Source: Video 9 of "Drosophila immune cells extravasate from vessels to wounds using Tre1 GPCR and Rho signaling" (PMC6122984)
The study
The authors make small laser wounds in the wing epithelium of living Drosophila pupae, about 75 h after puparium formation, close to a wing vein that carries hemolymph and hemocytes (immune cells). They film the hemocytes and test the role of chosen genes in their response.

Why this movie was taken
It is the tre1 knockdown condition. Tre1 is a G protein-coupled receptor already known from germ cell migration. tre1 RNAi is driven in hemocytes with srp-Gal4; the movie label does not say which RNAi line was used. Green: GFP-tagged Moesin expressed ubiquitously, labelled "epithelium". Red: mCherry-Moesin in hemocytes. Left panel, both channels; right panel, the red channel alone. The wound is labelled and, in the first frame, outlined in white; the vein is not marked. The printed clock runs from 20 to 132 min, about 2 min per frame, presumably counted from wounding. A scale bar is drawn but its length is not given.

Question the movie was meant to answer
How do the shape, position and movement of hemocytes with tre1 knockdown change over time near a wound?

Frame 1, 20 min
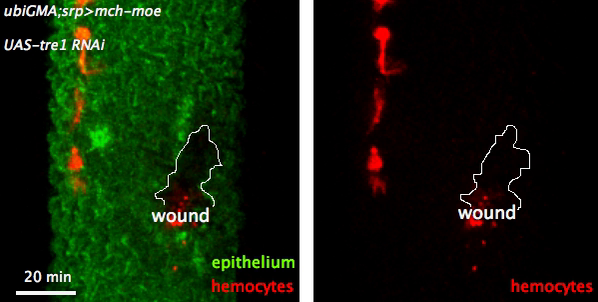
The pupal wing here is a thin epithelium with a hemolymph-filled vein running through it, and a laser has killed a patch of that epithelium. Moesin probes bind cortical F-actin, so they outline the epithelial cells and, separately, the hemocytes. In wild-type pupae of this age, damage signals from a wound draw hemocytes out of nearby veins. The cells must polarise, push through the vein wall and crawl across to clear debris, much like vertebrate leukocytes leaving a vessel. Tre1 is needed for germ cells to polarise and cross the gut epithelium, so its knockdown in hemocytes asks whether vein exit uses the same receptor.

At 20 min the hemocytes sit in single file, presumably inside the unmarked vein, and the tissue between them and the wound holds none. They are not all inert: one has a rounded body and a long process along the file, ending in a faint, actin-containing foot that spreads toward the wound side. Others are elongated or compact. That foot could be an early attempt at exit or ordinary probing; one frame cannot tell. The epithelial actin signal is low inside the wound. The small mCherry-channel specks at its lower end are probably debris or autofluorescence, since none has a cell's shape.

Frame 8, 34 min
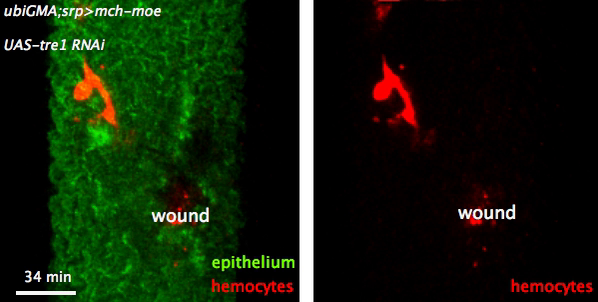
Despite the tre1 RNAi, hemocytes can still polarise and push actin-rich protrusions out of the file toward the wound. The foot seen at 20 min did not persist, so it was probably probing: its cell shortened and thickened along the file, then drew up against its neighbour. By 28 min the joined mass had spread a ragged fan sideways. Between 30 and 34 min this narrowed into one thick arm angled toward the wound, with a faint, probably lamellipodial tip.

A rounded body remains near the original line and has just been drawn up toward the base of the arm, as expected if a rear is being pulled through a tight gap in the vein wall. It could also be a second cell, since their borders cannot be resolved. The body has not visibly cleared the file, so exit is incomplete. Knockdown may be partial, or Tre1 may matter more for finishing exit than for sensing damage. The lowest hemocyte thinned and disappeared, perhaps moving out of focus.

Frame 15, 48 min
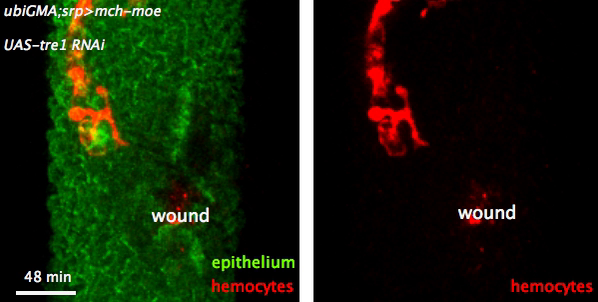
The leading hemocyte feeds its body into the arm but does not stay off the file. Between 38 and 42 min its rounded body flattens into a hook and drains outward, and by 44 min only a stub remains where it was. That favours the body being the rear of this same cell. From 46 min a side branch grows back into the file and ends in a knob. The tip forks toward the wound at 44 min, then collapses to a thin spike by 48 min. Competing protrusions that pull in different directions would explain the small net advance, and unstable polarity could reflect reduced Tre1, though wild-type hemocytes also branch.

A ruffled, actin-rimmed sheet has also spread over the file-side part of a star-shaped, GMA-bright patch. That patch has kept its place and size since 20 min, so it is a standing structure and not fresh debris, perhaps one of the campaniform sensilla found along vein L3 (PMC7252329). The sheet may be an exploring lamella or a second cell.

Meanwhile more hemocytes have come down the file, reaching the branched cell by 48 min, so supply along the presumed vein continues. None has reached the wound.

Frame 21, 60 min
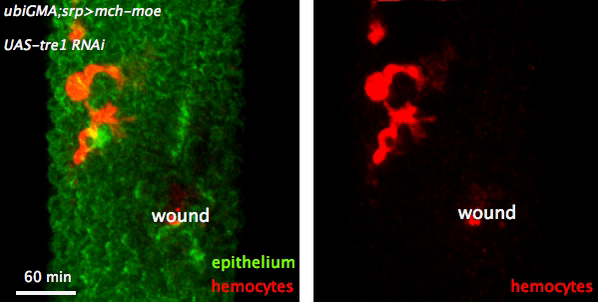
The first hemocyte returns its bulk to the file before trying again. Its wound-directed spike retracts by 52 min and the knob on its upper stub is gone by 54 min, while the branch that had grown back swells into a rounded body in the file. This apparently undoes the earlier transfer, though a newcomer touching it could contribute. The body stays put until 58 min, then by 60 min has emptied into a star-shaped mass beside the file. A slow search followed by a fast body transfer suits a bulky body, perhaps limited by its nucleus, squeezing through a narrow gap, probably driven by rear actomyosin.

Just upstream, a second hemocyte swells into a large rounded body, sends out a faint fan from 52 min, and thickens it into an arm tipped by a broad lamella. The body shrinks as the arm fills. This arm points sideways, not straight at the wound.

The sheet condenses into a ring that lies beside the GMA-bright patch, not around it, with a process pointing down the file; the gap above it at 58 min suggests a separate cell.

GMA signal also starts to return inside the outlined wound at its upstream end, from about 30% to 38% of that in intact epithelium, so the epithelium is probably spreading back. No hemocyte has reached the wound.

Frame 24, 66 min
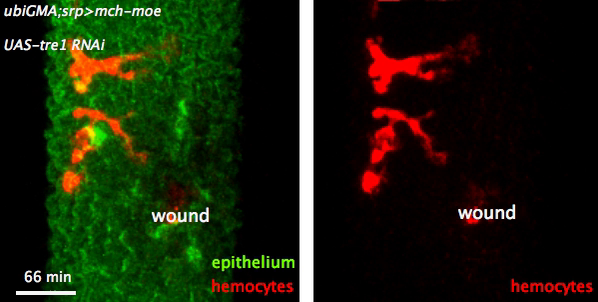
The first hemocyte now converts a broad search into one main front aimed at the wound, so reduced Tre1 has not abolished wound-directed polarity. Its star-shaped mass puts out faint sheets at 62 min, and by 66 min these have narrowed into a long arm with a small foot, while the upper branch shrinks to a twig. Local Rac-driven actin growth, with the winning front suppressing its rivals, could produce this. A blunt end still reaches back to the file at 64-66 min, so I was too quick at 60 min to say its body had left.

The upstream cell's round body flattens as its arm thickens and forks, still pointing sideways. By 64 min the mass has gained an upward extension just as the next hemocyte above disappears, so that cell has probably joined it.

Below the ring, which becomes ragged, a rounded hemocyte appears and separates by 66 min, travelling along the file rather than out of it. It may be a separate cell that had been touching the ring. The wound remains unreached.

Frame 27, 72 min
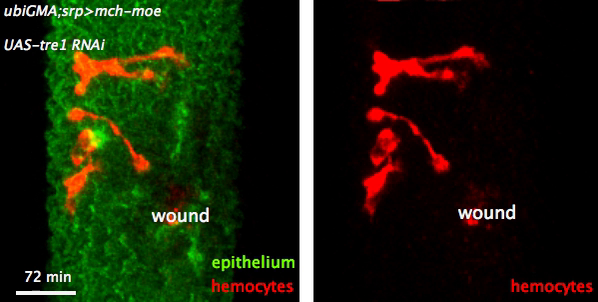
The first hemocyte now holds a single wound-directed front, but its rear does not let go. Its spare twig is gone by 68 min, fitting the idea that one front has won. The tip then gains little ground: its foot spreads as a loop, throws a faint side sheet at 70 min and condenses by 72 min. Meanwhile the shaft thins and a rounded end swells at the file. The cell is stretched between two anchors, perhaps because its nucleus is caught in the vein wall or rear adhesions persist. Reduced Tre1 could contribute, but this movie alone cannot show that.

In the upstream mass, the upper arm thickens near its tip as its shaft thins, so material is probably flowing outward. The lower branch also lengthens, through a faint sheet at 70 min, to a knob. Two sustained fronts fit two cells, or one cell with unresolved polarity.

The lowest hemocyte is not simply travelling along the file, as I suggested: it extends a side process up toward the ring and a tail downstream. No hemocyte has reached the wound.

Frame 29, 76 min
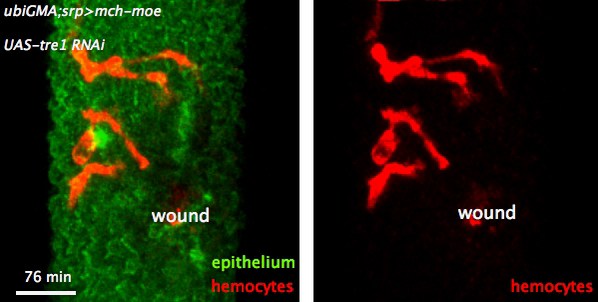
The first hemocyte finally pulls in its rear. The rounded end sits at the file through 74 min, then by 76 min has emptied into a thickened shaft, leaving a short, ragged end just off the file. So the anchor I described at 72 min was a delay, not a failure to release. The tip barely advances and its foot shrinks, so this is transfer of the body, not forward crawling. Sudden release after a long hold fits actomyosin pulling a caught nucleus or adhesion free. A thin strand now reaches the ring, perhaps a contact or retraction fibre.

The upstream mass draws in its lower lobe, and both arms bend wound-ward: the upper with a wispy tip, the lower with a swelling and faint lamella. Their sideways course is thus being corrected, so guidance persists despite the RNAi.

The lowest hemocyte thickens its side process out toward the wound side, while another hemocyte approaches along the file from upstream. None has reached the wound.

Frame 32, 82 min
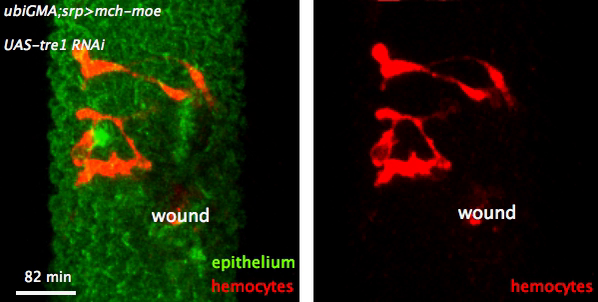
The lowest hemocyte now moves most of its visible mass off the file in about six minutes, far faster than the first cell, so reduced Tre1 does not impose a uniform delay on apparent exit. Its side process thickens as the downstream tail shortens and rounds up. By 82 min a broad, ragged mass, probably pulled forward by rear contraction, touches the first hemocyte's tip.

That first cell loses ground, its arm shortening at 78 min before regrowing a faint foot. Its shaft thins, a rounded end swells back toward the file, and a faint side branch extends across the wing, obliquely past the wound's upstream end. I overstated its rear release at 76 min: the front is again contested.

Upstream, both distal swellings move outward and their shafts thin, the upper to a thread, which favours two cells. Their fronts nearly meet, with the upper tip now roughly half a scale bar or less from the wound's upstream end, while a large mass remains at the file. The hemocyte approaching from above disappears, withdrawing or leaving focus. The wound remains unreached.

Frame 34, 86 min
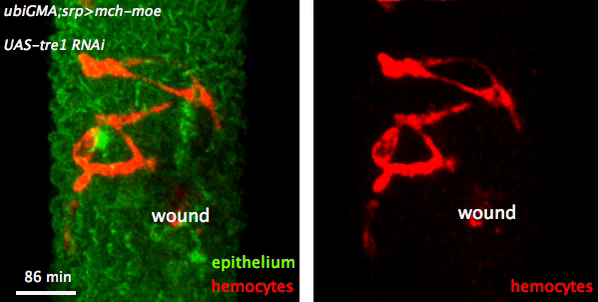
The first hemocyte now appears to repolarise, giving up the shaft that had come closest to the wound for a front that points across the wing, obliquely past the wound's upstream end. The faint side branch seen at 82 min grows a fan-like lamella by 84 min. By 86 min the rounded rear has emptied into it, leaving a thick, straight arm. The older shaft persists, so the cue may still be sensed while the competition between fronts shifts. Contact with the lowest hemocyte could also have steered it, as contact inhibition does in embryonic hemocytes (PMC4398973).

The lowest hemocyte stalls: its mass thins to a smooth band, its tip shrinks, and a rounded lobe swells back at the file. I overstated its exit at 82 min.

Upstream, a lobe briefly probes along the file, then draws in as the mass shifts into the arm bases. The distal swellings shrink as their fronts meet, and one thin tip lengthens until it just meets the upstream edge of the wound as outlined at 20 min. That is the first contact in projection, but only by a thread. A faint, elongated hemocyte appears farther downstream. No cell body has reached the wound.

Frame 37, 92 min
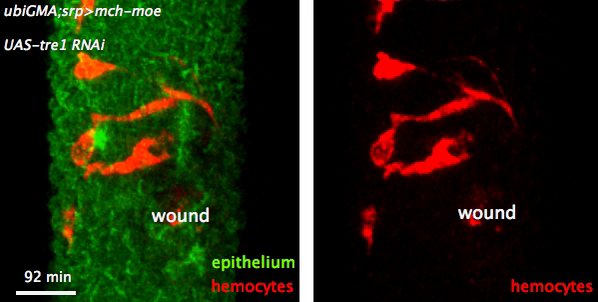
The lowest hemocyte now commits its body to the front, so its stall at 86 min was temporary. The neck to the rounded rear lobe thins while the front swells. The lobe holds at the file through 90 min, then within about two minutes empties forward, leaving a short, ragged tail beside the ring. This again suggests a caught rear, probably freed by actomyosin contraction. The front forks around a faint, cup-like lamella that faces the near edge of the outlined wound, only about a quarter of the scale bar away, so it is advancing on the wound.

The first hemocyte loses its wound-directed shaft by 88 min, supporting repolarisation. That shaft retracts or leaves material on its neighbour, whose lobe swells at the old contact. Its remaining arm thickens outward and by 92 min meets the upstream cells' distal processes, where borders are unclear.

The upstream mass instead rounds up at the file as its arms thin to broken threads, so its exit attempt is probably failing. Another hemocyte arrives along the file from upstream. Only the upstream group's thread-like tip lies close to the wound's edge; no cell body has reached it.

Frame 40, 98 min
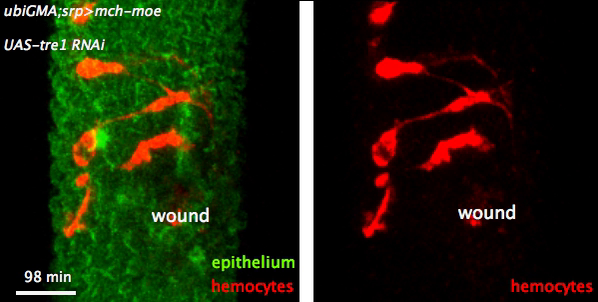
The lowest hemocyte now gets free of the file and its front meets the wound's edge, the clearest complete exit so far, so reduced Tre1 does not block apparent vein exit or guidance in this cell. Its fork resolves first: the upper prong extends while the lower one shrinks to a stub by 96 min. The rear stretches into a thin strand, and by 98 min the link to the file has faded to background, with the body lying as a compact band off the file. A small rounded piece left below the ring may be its torn-off tail or part of another cell. The winning prong leads across the wing, and by 98 min its faint tip touches the near edge of the wound as outlined at 20 min.

The first hemocyte gathers its bulk at its contact with the upstream processes, leaving a thinning shaft to the ring and a faint distal fan.

I called the upstream exit failing too soon: that mass pushes out a blunt lobe at 94 min and briefly thickens its lower thread, though most of it stays at the file.

The downstream hemocyte extends upstream along the file toward the rounded piece. No cell body has reached the wound.

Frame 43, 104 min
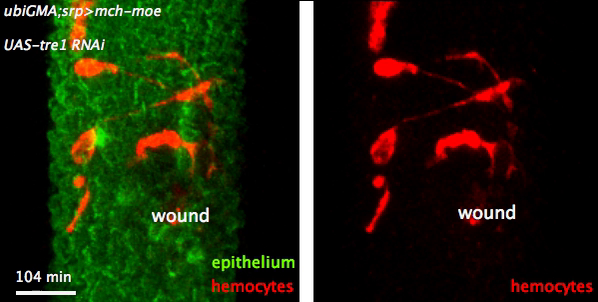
The freed hemocyte now sends its front into the wound area, so its guidance is working although its body follows slowly. Its trailing tail is drawn in by 100 min. The faint leading lamella crosses the near edge of the original outline at 100 min, bends downstream, and by 104 min has become a thin, forked process within it. The rear also puts out a faint sheet on the file side. GMA signal in this part of the outline has roughly doubled since early in the movie, and much of that rise came before any hemocyte arrived, so the front may be entering epithelium that has already partly closed.

The first hemocyte shifts its bulk outward as its shaft thins to background level and apparently parts from the ring. Beyond it, a fine process extending from the shared distal contacts ends in a small forked foot, also within the outline by 104 min; its owner is unclear.

The upstream mass's upper thread thickens through 102 min, then breaks near the mass, leaving a free-ended distal piece. This could be a second cell pulling free or a torn process. The mass stays at the file as another hemocyte arrives from upstream. The freed cell's body only borders the outlined wound.

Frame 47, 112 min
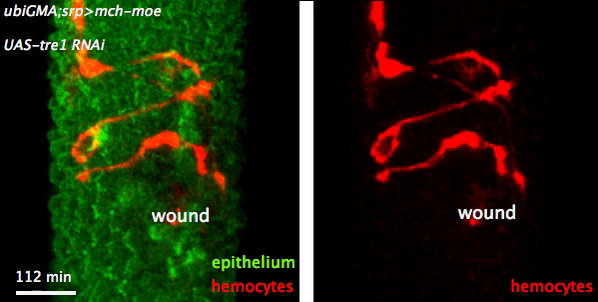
The freed hemocyte now spreads its front across the wound area but also grows back toward the file, so its polarity is split again. Its forked process thickens into a broad, ruffled front by 108 min, when part of its bulk overlies the original outline, then into a compact arm running downstream within it. From its rear, the faint sheet lengthens steadily, reaching the rounded piece at the file by 112 min, after about 14 minutes with no visible link. This outgrowth is new and probably actin-driven, perhaps toward debris or a neighbour. The bulk stays between the two ends while the neck behind the front thins, so growth at opposite ends may be holding it back.

The fine strand from the distal contacts now ends in a swollen tip at the wound's far margin. An owner in that group is possible, but the freed cell's own lamella reached close to that spot at 108-110 min and could have left it there. The upper free-ended piece throws out faint sheets, so it is motile, not torn debris.

The first cell's shaft is continuous with the ring again from 106 min, so it had either only thinned out of view or regrown. The upstream mass stays put, meeting a newcomer, while the downstream hemocyte leaves view. No cell body has crossed the wound.

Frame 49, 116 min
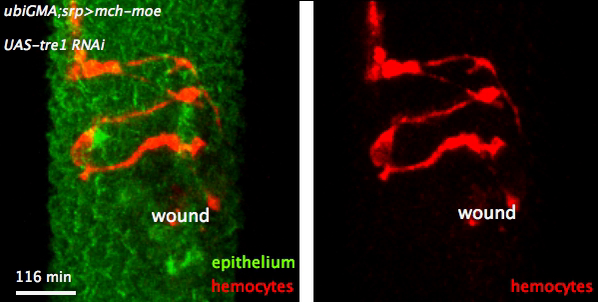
The freed hemocyte draws in its front within the wound area and reinforces its link back toward the file, so its split polarity is for now resolving the wrong way. By 114 min the arm has shortened into a rounded lobe trailing a thin spike, probably a retraction fibre. By 116 min only a forked stub facing across the wing remains, still overlying the file-side edge of the outlined wound, and the process to the file stays thick and continuous. Material is probably flowing back as the front loses adhesion or actin support.

The swollen tip now sits apart from its strand at the downstream margin of the wound. It may be a shed cell fragment, a small cell or the end of a thread too faint to see. The upper piece withdraws its faint sheet and sends a new thread wound-ward past the distal contacts, almost to the wound's upstream edge. Those contacts round up into a compact body, supporting separate cells.

The upstream mass pushes a thick, blunt lobe off the file by 116 min, resuming its exit attempt. A thin sheet partly fills the ring's hollow. No large hemocyte body has crossed into the wound.

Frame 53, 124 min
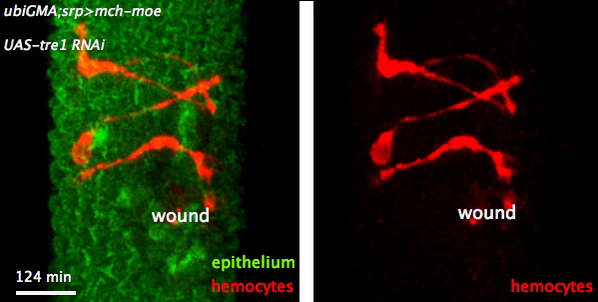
The freed hemocyte reverses its retreat and reaches across the wound area to its downstream margin, so the loss of front at 116 min was temporary. Its stub sends a faint sheet to the isolated swollen tip by 118 min. This becomes a broad lamella, then by 122 min a solid arm whose forked foot lies at that margin. By 124 min the arm has pulled back partway, leaving a swelling there again. That swelling is therefore probably an adherent remnant or tip of this cell's front. Its link to the file thins, beads and breaks near the file, as if the competing rear end is giving way, though the body barely moves.

The first hemocyte empties its compact body into an outward arm as its shaft thins. The upper cell's wound-ward thread retracts to a short branch beside it; neither advances on the wound.

The upstream mass keeps its bulk at the file while rebuilding its lower thread, and the file above empties to one short process, so fresh supply has paused. Reduced Tre1 permits a front to span the original wound here, but the cell body stays at its near edge.

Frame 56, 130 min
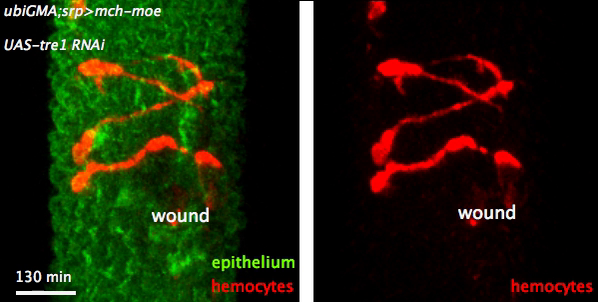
The freed hemocyte reinforces its hold on the file just as its front nearly separates from its body. I was wrong at 124 min that the rear link was giving way: it rejoins the file by 126 min, then thickens, with a large rounded end there.

At 126 min a fine strand joins the front to the swelling at the wound margin, supporting that swelling as part of this cell. The swelling then fades into a faint sheet, while the front becomes a compact lump facing across the wing. By 130 min only a beaded, broken-looking neck joins it to the body, which has hardly moved. Opposing tractions may be pulling the cell apart, or this end may be a second cell.

At the distal contacts, the wound-ward branch shrinks to a stub as the upper arched thread thickens, so the upper cell is probably withdrawing it.

The upstream mass draws in its process along the file, rounds up, then stretches outward with a small wound-side branch. Another hemocyte arrives upstream, so supply resumes.

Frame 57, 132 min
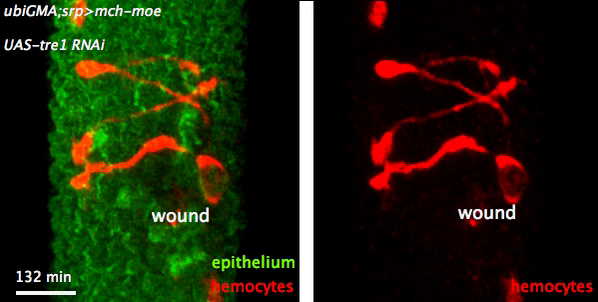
The front in the wound area suddenly re-spreads, within two minutes of looking almost cut off. The compact lump and faint sheet of 130 min become a rounded, actin-rimmed lamella lying within the original outline, with a dense end toward its downstream margin, probably through fast Rac-driven growth. Its hollow could be a thin sheet or a cup around debris. The beads are gone, leaving the body a pointed tip and at most a faint link. Such vigour with so little connection favours a second cell, or a motile fragment, over a dying remnant. The body and its hold on the file barely change.

The upstream mass withdraws its wound-side branch and rounds into a teardrop, while its lower arm now crosses the first hemocyte's shaft and curves further wound-ward, supporting separate cells. The upper thread parts from the distal contacts.

New hemocyte signal also appears beyond the wound, on the side away from the file. By the end, tre1-knockdown hemocytes have polarised and sent fronts into the wound area, but their bodies stay near the file or the wound's near edge. In a control wing from the same study (Video 8), a hemocyte instead left the file and settled compactly at the wound edge between 16 and 28 min. One example cannot fix Tre1's share.

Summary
Wounds release signals that polarise hemocytes. To respond, the cells must extend actin-rich fronts, squeeze their bodies out of the vein and release their rears. Here tre1-knockdown hemocytes begin in single file in the presumed vein (20 min). From 28-34 min they push arms sideways. The first cell empties its body outward at 38-44 min, re-enters the file by 52 min, and by 66 min aims a front at the wound that stalls at about 0.4 of a scale bar away. By 86 min it has switched to an oblique front, and later spans from the ring at the file to the distal contacts. Meanwhile epithelial actin signal returns inside the wound, mostly from 50 min on. The lowest hemocyte releases its visible rear at 92-98 min, touches the near edge of the originally outlined wound at 98 min and has its front inside it from 100 min. It regrows a link to the file by 112 min, and its bulk stays at the wound's near edge. Its apparent front spans to the downstream margin at 122 min and re-spreads at 132 min, when its link to the body is doubtful. The upstream mass stays at the file with long, thin arms, despite newcomers. Actin protrusion and orientation are therefore active, while body transfer and rear release are slow or reversible.

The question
Partly answered. Compact or elongated hemocytes in file (20 min) become branched (66 min), then thin and stretched across the wing (86-132 min). Fronts reach the wound area, by a thread at 86 min and by a substantial front from 98-100 min, but most bulk stays at the file or short of the wound. Reduced Tre1 thus does not abolish protrusion or wound-directed polarity; exit and recruitment look inefficient. In a control wing from the same study (Video 8), a hemocyte left the file and sat compactly at the wound edge between 16 and 28 min. A later study found that Tre1-deficient hemocytes attempt exit as often as wild type, but have long leading edges and tails that stay stuck to the vein (PMC13694715), which fits this movie. The movie alone cannot show how much Tre1 contributes: it has no control of its own, knockdown level or vein marker, cell borders merge, and filming starts at 20 min.

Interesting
1. Hemocytes advance at the front while the rear holds, then sometimes empties within about two minutes (74-76, 90-92 min), and may swell back at the file (46-52, 78-82 min). Tre1 has been linked to localised Rho1 activity that retracts the tail and releases adhesions (PMC13694715); nuclear trapping could add to it. The pattern is fairly certain, the cause here is not. Film nuclear, active-Rho1 and vein-wall markers in control and knockdown.

2. The wound-side front re-spreads at 132 min despite a barely visible link to its body. It could be a second cell or a motile fragment. Re-spreading is clear, identity uncertain. A nuclear marker, sparse labelling and photoconversion of the body would test continuity.

3. GMA signal inside the outlined wound rises at its upstream end from about 28% of intact epithelium (20 min) to nearly half by 76 min, before any hemocyte arrives. The epithelium is probably closing without them, so late hemocytes may meet a fading cue. The rise is clear; closure is likely but a projection cannot prove it, and after 100 min hemocytes add their own GMA. A membrane marker in three dimensions, with hemocytes ablated or re-wounding at 90 min, would test both ideas.

